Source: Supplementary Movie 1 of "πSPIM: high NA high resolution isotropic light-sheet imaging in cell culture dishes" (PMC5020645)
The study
The authors build a light-sheet microscope with two non-orthogonal objectives for imaging cells on the glass bottom of a culture dish, and test its resolution and its use on living cells.

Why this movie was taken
It is a demonstration on a living, untreated yeast cell, attached to the glass with ConA. Two proteins of the clathrin-mediated endocytosis machinery are tagged: Sla1-EGFP (presumably green) and Abp1-mCherry (presumably red; Abp1 marks actin-dependent events). Overlap would look yellow. Columns are labelled x,y, x,z and y,z. Drawings at left show the planes: the top row appears to be cuts off the cell centre, the middle row cuts through the middle, and the bottom row probably whole-volume projections. The extra view at right is unlabelled, possibly a 3D rendering. One z-stack every 567 ms, voxels 104 x 104 x 100 nm; the clock runs from 0.00 to 50.73 s. Scale bar 2 µm. Stacks were bleach corrected.

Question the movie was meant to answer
Where over the whole cell, and when, do the Sla1 and Abp1 signals appear and disappear, and how do the two relate at individual sites?

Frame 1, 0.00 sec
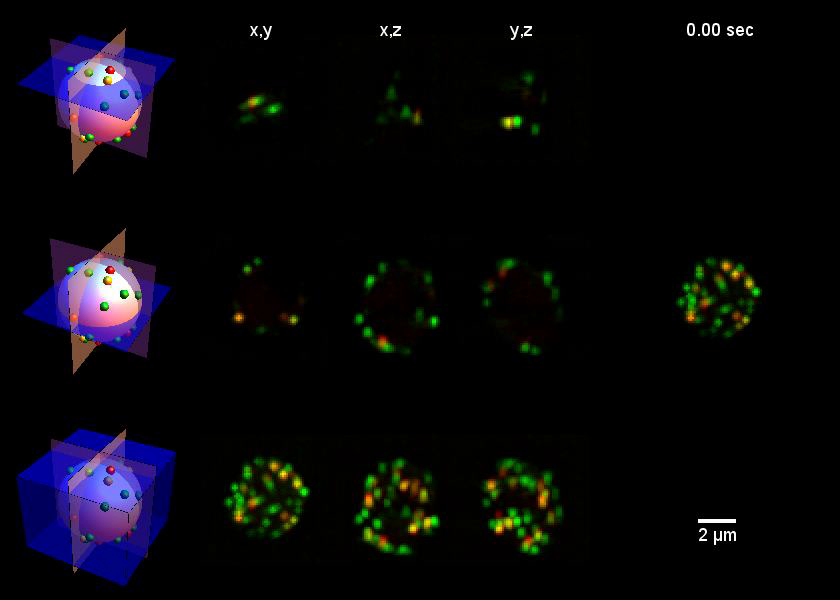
This yeast cell takes up plasma membrane and cargo through dozens of separate clathrin-mediated endocytic sites, each a transient protein patch at the cortex. From other work in budding yeast, Sla1 joins the coat in the later, more regular part of assembly, binding cargo and helping to hold back the actin nucleator Las17 [PMC12081870]. Arp2/3 then builds a branched actin network, to which Abp1 binds, and its force pulls the membrane inward against high turgor. Sla1 patches last about 36 s and Abp1 patches about 13 s in wild-type cells [PMC4775215], overlapping late in Sla1's life, with Abp1 usually lost last. Stacks every 567 ms should therefore resolve each handover across the whole surface.

At the start, the cell is endocytosing actively and its sites are out of step. Sections through the middle show patches confined to the rim around a nearly empty interior, with only faint Abp1 haze, probably a cytosolic pool. Many patches carry Sla1 alone, consistent with coats awaiting actin; fewer carry both proteins, as expected during invagination, and a few are mostly Abp1, perhaps near scission or just after it. One Abp1-rich spot lies slightly inward of neighbouring Sla1, though two adjacent sites could look the same. Patches cover the cell, about 4.5 µm across and 5 µm deep, without an obvious bud or polarised cluster, suggesting isotropic growth.

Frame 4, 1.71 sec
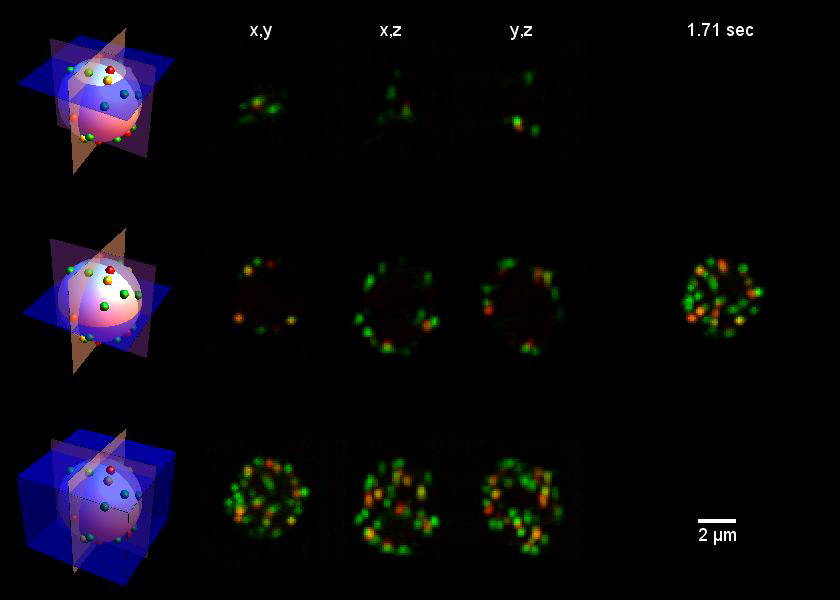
One anchored coat is recruiting actin, while other Abp1 patches are already on the move. At one rim site Sla1 dominates at the start; its Abp1 roughly triples by 1.71 s and draws level with Sla1 without the patch shifting, as expected when actin assembles on a coat still in place. Across the rim an older site keeps its Abp1 from 0.57 s on but loses about a quarter of its Sla1, consistent with a coat starting to come off.

Two other Abp1 patches that appear next to Sla1 in the middle sections probably arrive there instead of assembling there. One enters at 0.57 s, after a bright double-labelled patch lay a few tenths of a micrometre outside that section in the stack before. The other appears on the side of the cell at 1.14 s, already at full strength in the whole-volume views, as a similar patch less than 1 µm away disappears. Abp1 normally builds over several seconds, so travelling patches, perhaps newly released vesicles, fit better than sudden assembly.

The first stack is about a third brighter than the next in both labels, so losses from it are uncertain. Many Sla1-only patches hold position, consistent with coats anchored at the cortex for much longer than 1.7 s.

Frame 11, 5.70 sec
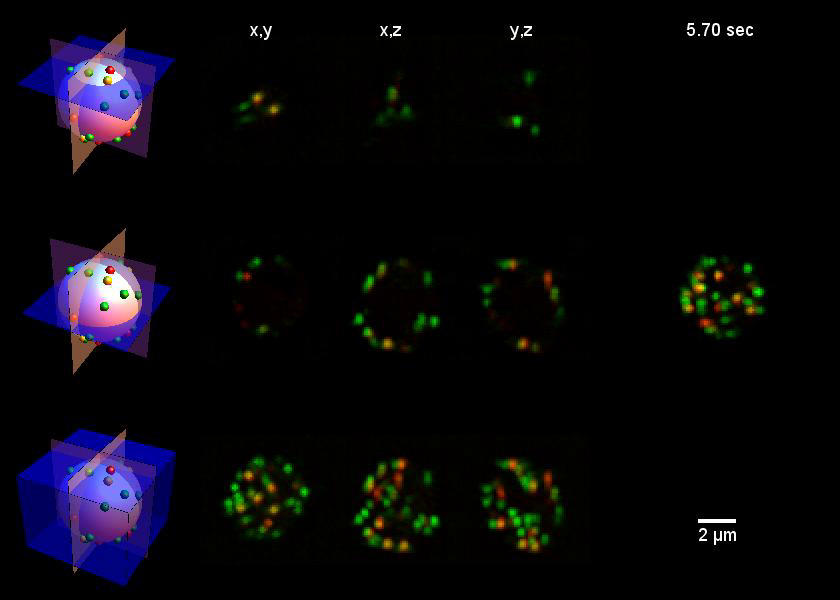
Individual sites are now passing through the handover in the expected order. In an off-centre section, a patch carrying Sla1 alone gains Abp1 by about 4.6 s and carries both strongly by 5.7 s, while a patch in a middle section turns from Sla1-dominated to Abp1-rich over the same few seconds. Actin is therefore probably assembling on existing coats. Further along, one rim site shifts steadily from mixed to mostly Abp1, suggesting that Sla1 leaves as the membrane is pulled in and the actin network outlasts it. Two other rim sites lose their signal by 4.6 s, one after becoming mostly Abp1, consistent with scission and actin disassembly, although neither step is resolved.

The two Abp1 patches that arrived beside Sla1 in the previous interval do not stay. The one on the side of the cell loses Sla1 and then Abp1 and has left its place by 4 s. The rim patch shifts by roughly half a micrometre from about 2.9 s and fades, while the Sla1 coat beside it persists. Both behave like patches passing separate, still waiting coats. Many Sla1-only coats hold position.

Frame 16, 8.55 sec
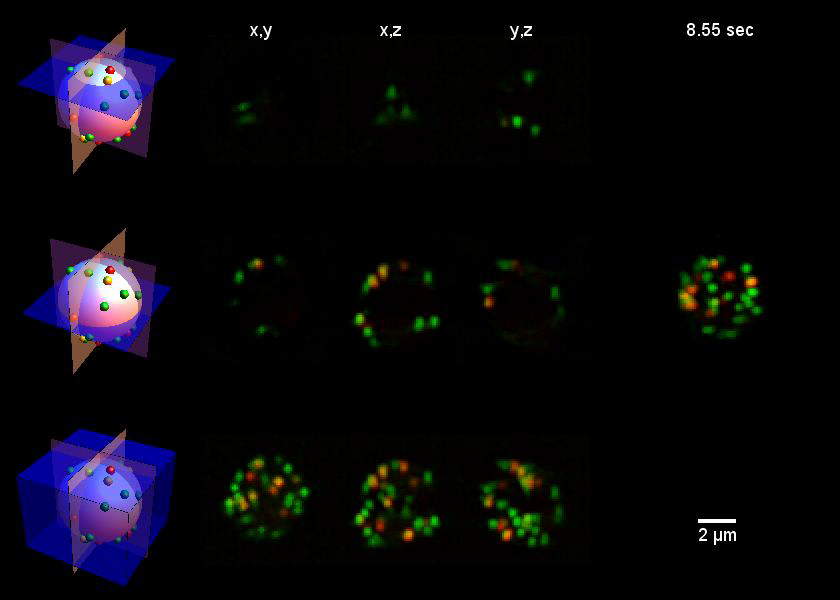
New sites are entering the actin phase while older ones leave. On one side of the cell, a steady Sla1-only coat gains Abp1 from about 6.8 s and is strongly double-labelled by 8.55 s. Two neighbouring coats elsewhere on the rim also become richer in Abp1 while keeping their Sla1, so actin is probably assembling beneath coats still in place.

The pair of double-labelled patches in the off-centre section, including the one that gained Abp1 near 4.6 s, moves away from its place. The leading patch loses about half its Sla1 by 6.84 s as it sets off, and the other follows from about 7.4 s, in steps of 0.3-0.7 µm per stack. They are hard to separate by 8 s and leave that section in the next stack, when the whole-volume views show one bright Abp1-rich patch about 1.4 µm from where the second started and 0.3-0.4 µm deeper. The steady path favours travel over one site vanishing as another appears. Newly released vesicles move like this while still carrying actin, though scission is not resolved and the two may have merged in the image.

Another Abp1-rich rim patch fades from its section. Many Sla1-only coats stay anchored, so timing remains local to each site.

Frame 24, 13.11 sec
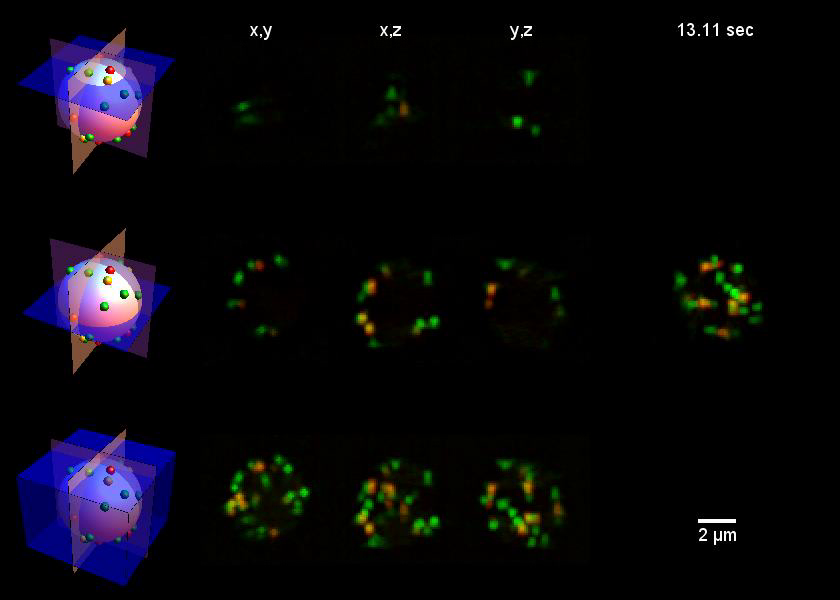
Neighbouring sites are running the same coat-to-actin program a few seconds apart, which supports a clock set within each site. In the middle y,z section, two adjacent rim patches show this: the leading one, whose Abp1 rose near 6.8 s, goes from mixed to mostly Abp1 by about 11.4 s, while the other, mostly Sla1 at 8.55 s, gains Abp1 from about 9 s, carries both by 11.4 s and is Abp1-rich by about 12.5 s. Off-centre, another coat gains Abp1 from about 9-10 s while nearby coats stay Sla1-only. Elsewhere on the rim, a double-labelled patch loses its Sla1 and keeps Abp1, consistent with the coat coming off before actin disassembles.

The travelling patch from the previous interval completes its course. The whole-volume views follow it to about 2.3 µm from its starting place by 9.7 s, after which it slows and fades by about 12 s, as expected of a vesicle shedding its actin, though its membrane is unlabelled. Several patches on the cell faces also vanish, leaving the centre of the x,y projection nearly empty. The persistent Sla1-only coats show that this is not general dimming.

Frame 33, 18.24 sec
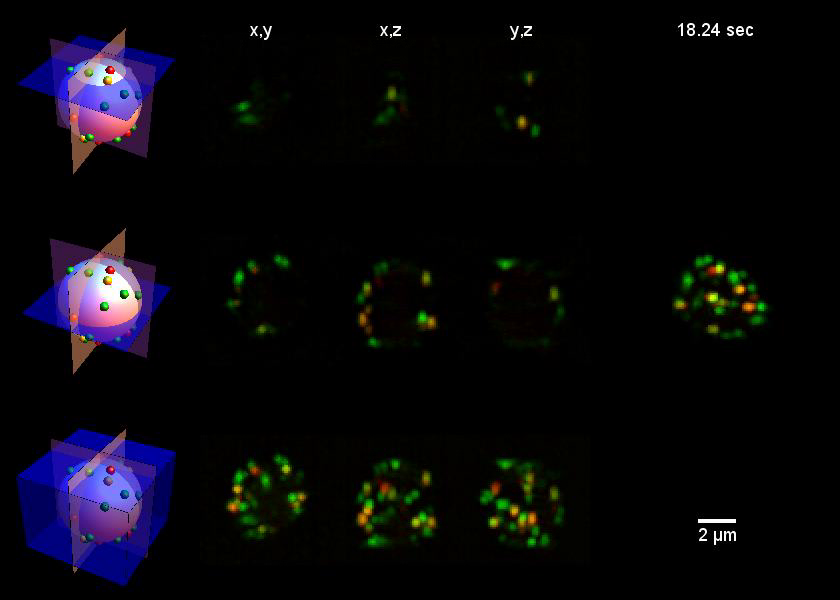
Several waiting coats recruit actin within a few seconds of each other, while older sites finish. One Sla1-only coat, seen both in the off-centre y,z section and as the outer of an adjacent pair in the middle x,z section, gains Abp1 from about 15 s and carries both strongly by 16-17.7 s; by 18.24 s both signals are falling. It had carried Sla1 alone for most of the recording so far, so actin came at least 13 s after its coat. The inner coat of the pair and another coat beside it stay Sla1-only. Two other rim coats also turn double-labelled by about 16.5-18 s. Close neighbours differing this way again favours a trigger within each site, probably release of Las17 inhibition, over a cell-wide signal.

The two neighbouring rim sites from the previous interval end differently. The older fades in place by about 16 s. The younger keeps its Abp1 to about 18 s while its Sla1 falls by nearly half, and from about 15.4 s it shifts roughly half a micrometre, partly out of its section. It may be an uncoated vesicle drifting with residual actin, although an attached patch could also shift and scission is not resolved.

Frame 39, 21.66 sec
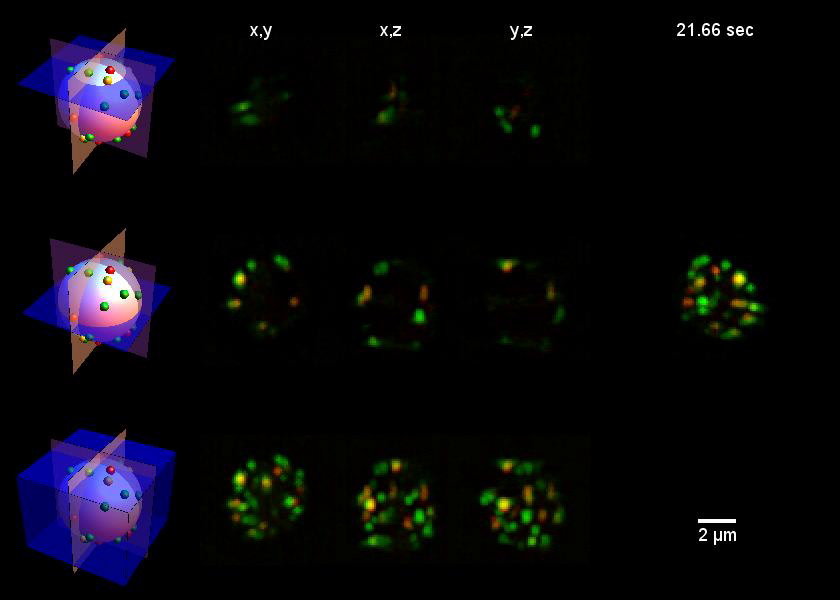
Sites that recruited actin a few seconds ago are now finishing, while neighbouring coats take their turn. The outer site of the adjacent pair in the middle x,z section, also visible in the off-centre y,z section, loses Sla1 and Abp1 together, with Abp1 slightly ahead of Sla1 in strength, and is gone from its place by about 21 s. Its actin phase lasted about 6 s. The inner coat remains Sla1-dominated throughout, so one site completed without triggering the other, which strengthens the case for a local trigger.

A candidate for a vesicle leaving lies farther along the same side in that section. A double-labelled patch holds still until about 20 s, becomes Abp1-rich as Sla1 declines, then shifts roughly 0.4-0.5 µm by 21.66 s. An Abp1 spot appears in the middle x,y section at the matching rim position, supporting real movement through the volume. This suggests scission followed by drift with residual actin, though motion of an attached patch is not excluded.

Two Sla1-rich coats gain Abp1. At the top of the y,z section Abp1 builds over about 2 s, to match Sla1 by 21 s. On the side of the cell it appears almost at once at about 20.5 s, just as the double-labelled site 0.4 µm away dims, so actin moving over from that neighbour may explain part of it.

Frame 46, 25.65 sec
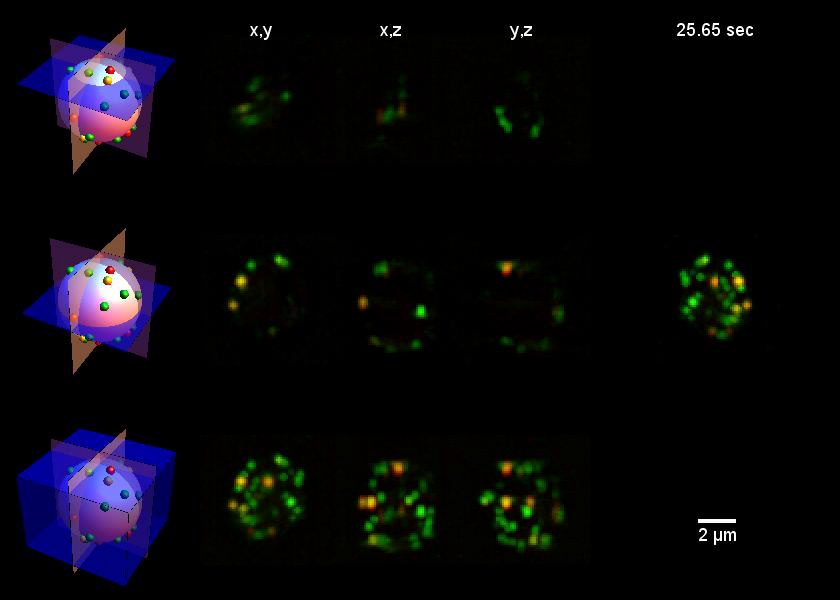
Several sites are finishing their actin phase faster than coats enter it, leaving fewer Abp1-rich patches among many anchored Sla1-only coats. The vesicle candidate from the previous interval is gone from its middle sections by about 24 s, consistent with its residual actin disassembling. A second one crosses the middle y,z section in a single stack at 22.23 s. The whole-volume views trace it back to a double-labelled site that held still until about 21 s; it then loses most of its Sla1, travels about 1 µm in roughly 1.7 s, ends about 0.4 µm deeper in the cell, and fades by about 24 s. Coat loss with departure, then dimming, is what a released vesicle shedding actin would show.

The best-resolved late site sits at the top rim of the y,z section. It holds its position as Abp1 grows relative to Sla1, and by 25.65 s its Abp1-rich part lies inward of the double-labelled part. All the whole-volume views agree, so actin is probably extending inward with the invagination while some coat remains. A bright double-labelled patch at the side also tips toward Abp1 without moving, and an off-centre Sla1-rich coat gains Abp1 by about 23 s.

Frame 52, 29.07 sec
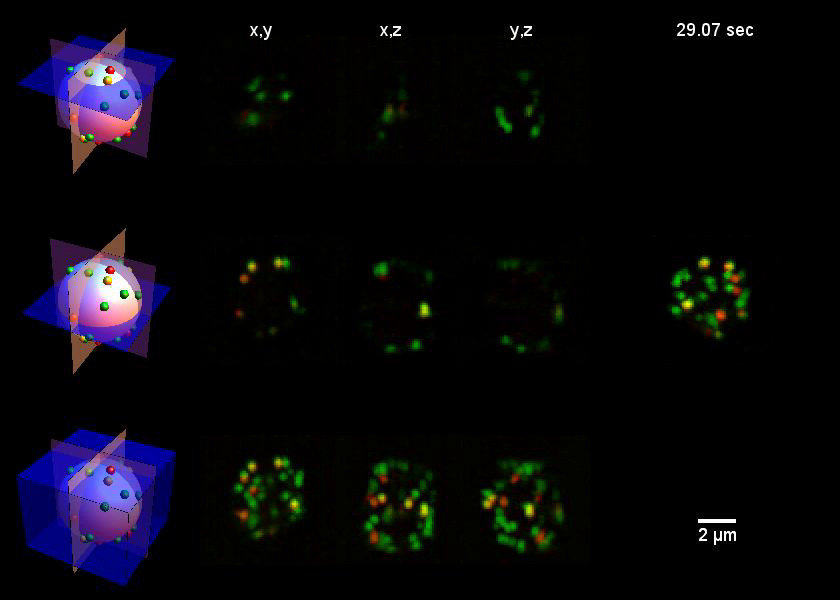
The top-rim site from the last interval now appears to release its vesicle, giving the clearest coat-loss-then-departure sequence so far. Its Sla1 drops by almost half between 25.65 and 26.22 s, and in the same stack its Abp1-rich patch starts to move inward in the y,z section. As it leaves that section at 27.93 s, an Abp1 spot nearly free of Sla1 appears in the middle x,z section, below an anchored Sla1 coat, and fades by 29.07 s. The whole-volume views show one patch travelling about 1.2 µm in 3 s, ending some 0.6 µm deeper in the cell, so it moves both along the cortex and inward. Coat loss with movement fits scission and drift with residual actin, though the pinch itself is unresolved.

The balance has shifted back toward coats entering the actin phase. Across the x,z section, a steady Sla1-only coat gains Abp1 from about 26.2 s and is strongly double-labelled by 27.4 s without moving, while the opposite site loses Sla1, then Abp1. Along the x,y rim, two waiting coats gain Abp1 one after the other, as their older neighbour becomes Abp1-rich and dims.

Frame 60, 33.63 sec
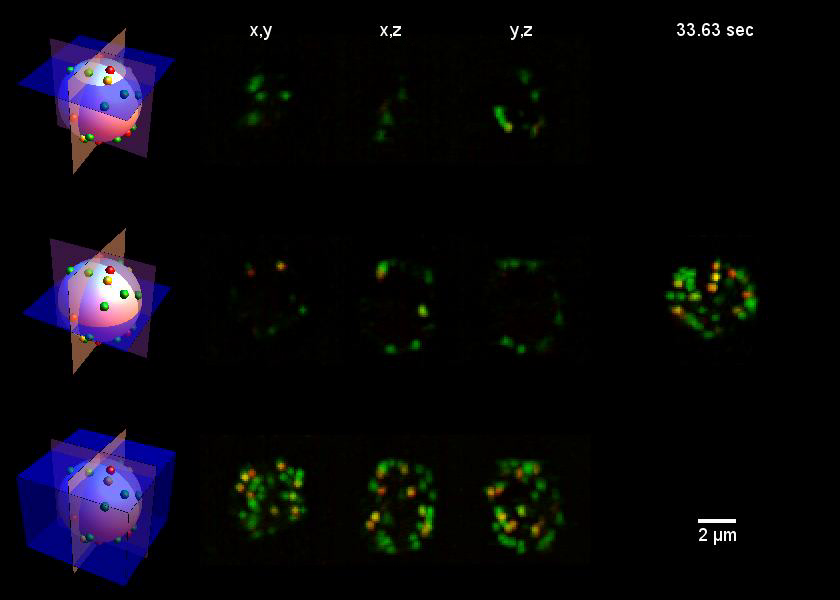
The site-by-site handover continues, and one of the two rim coats that had just gained actin probably releases a vesicle. In the middle x,y section it loses Sla1 by 30.78 s, and by 31.35 s an Abp1-rich spot lies between two other labelled patches; it has left the section by 31.92 s. The middle y,z section shows the same spot at the matching rim at 30.78-31.35 s. At 31.92 s an Abp1 patch sits about 0.65 µm farther along that rim and is gone by 33.06 s. It may be the same vesicle, but it carries more Sla1, so it could belong to another site; scission is unresolved. A Sla1-rich coat beside the parent gains Abp1 and stays put, while the other of the two rim coats loses Sla1 from about 32 s and shifts a few tenths of a micrometre inward.

Across the x,z section, Abp1 appears from about 30 s just inward of an anchored Sla1 coat. In the whole-volume views it peaks about half a micrometre from that coat, at a spot with its own weaker Sla1, so a separate site is in its actin phase while the brighter coat still waits. The opposite site, double-labelled since about 27.4 s, dims without first becoming Abp1-rich; an overlapping Sla1 coat could mask its handover. Several Sla1-only coats still wait at the cortex.

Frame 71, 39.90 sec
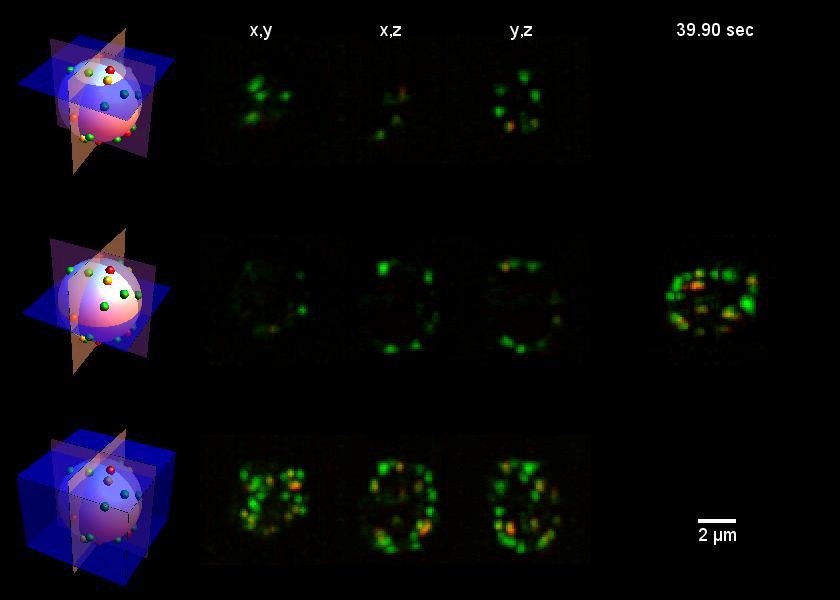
Sites along the cortex are finishing actin phases, leaving fewer Abp1-rich patches by 39.90 s while many Sla1 coats remain anchored. In the middle x,y section, two Abp1-bearing rim patches are gone by 36.48 s. One of them travels roughly 1 µm along the rim between 33.63 and 35.91 s as its Abp1 weakens. The labelled patch that appears at the matching y,z rim by 34.77 s and fades by about 38 s is the same one seen from another side. The path fits vesicle release and drift with residual actin, but the patch still shows some Sla1, so it may be incompletely uncoated or passing a weak coat.

The off-centre y,z section shows an anchored actin phase: a double-labelled site holds position for about 6 s and ends Abp1-rich, while its neighbour stays Sla1-dominated. A waiting coat at the top of the middle y,z section gains Abp1 by about 39 s.

The x,z coat next to a separate actin-bearing site keeps its strong Sla1 and still has no Abp1, while that neighbour loses its Abp1 by about 38 s. Half a micrometre is enough to separate the timing of two sites.

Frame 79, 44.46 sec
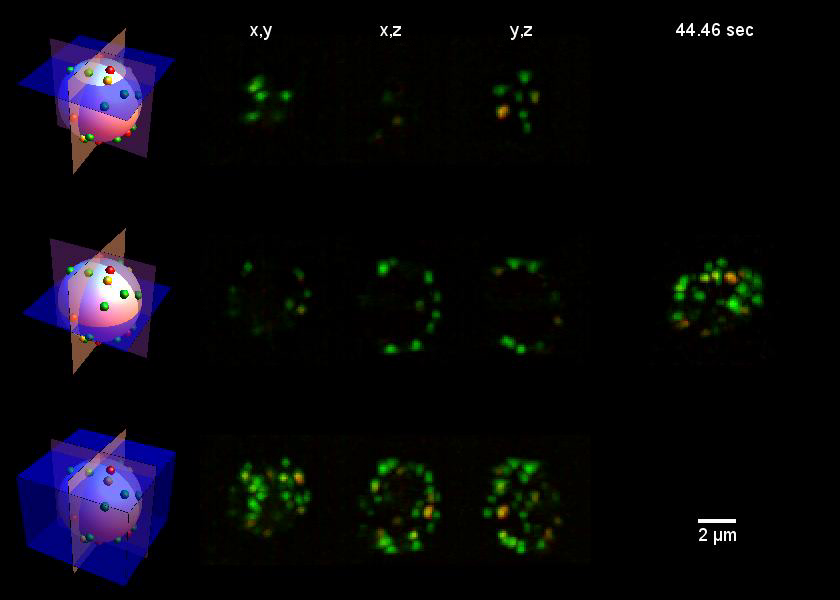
Coats are handing over to actin and new coats are joining the cortex. The off-centre y,z section shows the end of one site and the start of the next. The Abp1-rich site there loses most of its remaining Sla1 by 41.61 s and its Abp1 by about 42.2 s. A neighbouring Sla1-only coat, anchored throughout, then gains Abp1 by 42.75 s and is strongly double-labelled by 44.46 s, as expected when actin builds on a coat still in place; the whole-volume side views agree.

As the older site fades, a faint Abp1 spot with little Sla1 flashes in the middle y,z section, only at 41.61 s. It lies about 2 µm from that site, which still carries Abp1 in the same stack, so it is unlikely to be its vesicle. Its origin cannot be followed.

The top y,z site that gained actin near 39 s becomes Abp1-rich by about 41 s and holds still for roughly 5 s. From 43.9 s it shifts about 0.4 µm while dimming and losing Sla1, as a vesicle leaving with residual actin would. Along one side of the x,z section, Sla1-only patches strengthen from about 43 s, probably newly maturing coats replenishing the waiting pool.

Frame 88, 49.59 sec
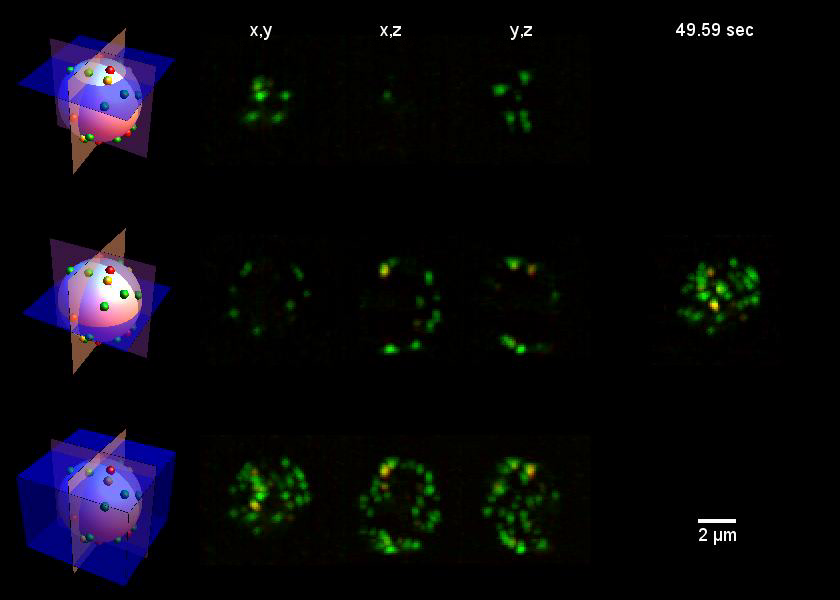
The cell turns over one set of actin-bearing sites as anchored coats begin the next. The off-centre y,z site that gained actin near 42.75 s is most Abp1-rich at about 45 s, then dims and leaves its position by 46.74 s. By then Abp1 overlaps Sla1 roughly 0.6 µm along the cortex; it is gone by 49.02 s, but Sla1 stays. This suggests a vesicle drifting past a separate coat, although a brief actin phase at the second site could look similar. At the middle x,y rim, a Sla1-rich patch carries more Abp1 around 45-45.6 s and both signals then fall together by 46.74 s, so no order of loss can be read there.

Near the top of the middle y,z section, a waiting coat gains Abp1 from about 46 s. By 47.88 s its Abp1 lies slightly inward of Sla1, as expected if actin builds around an invagination while the coat remains. In the x,z section the steady coat that waited through its neighbour's earlier actin phase finally becomes double-labelled by 49.02-49.59 s, after more than 20 s with Sla1 alone. Many neighbours remain Sla1-only, again favouring local timing.

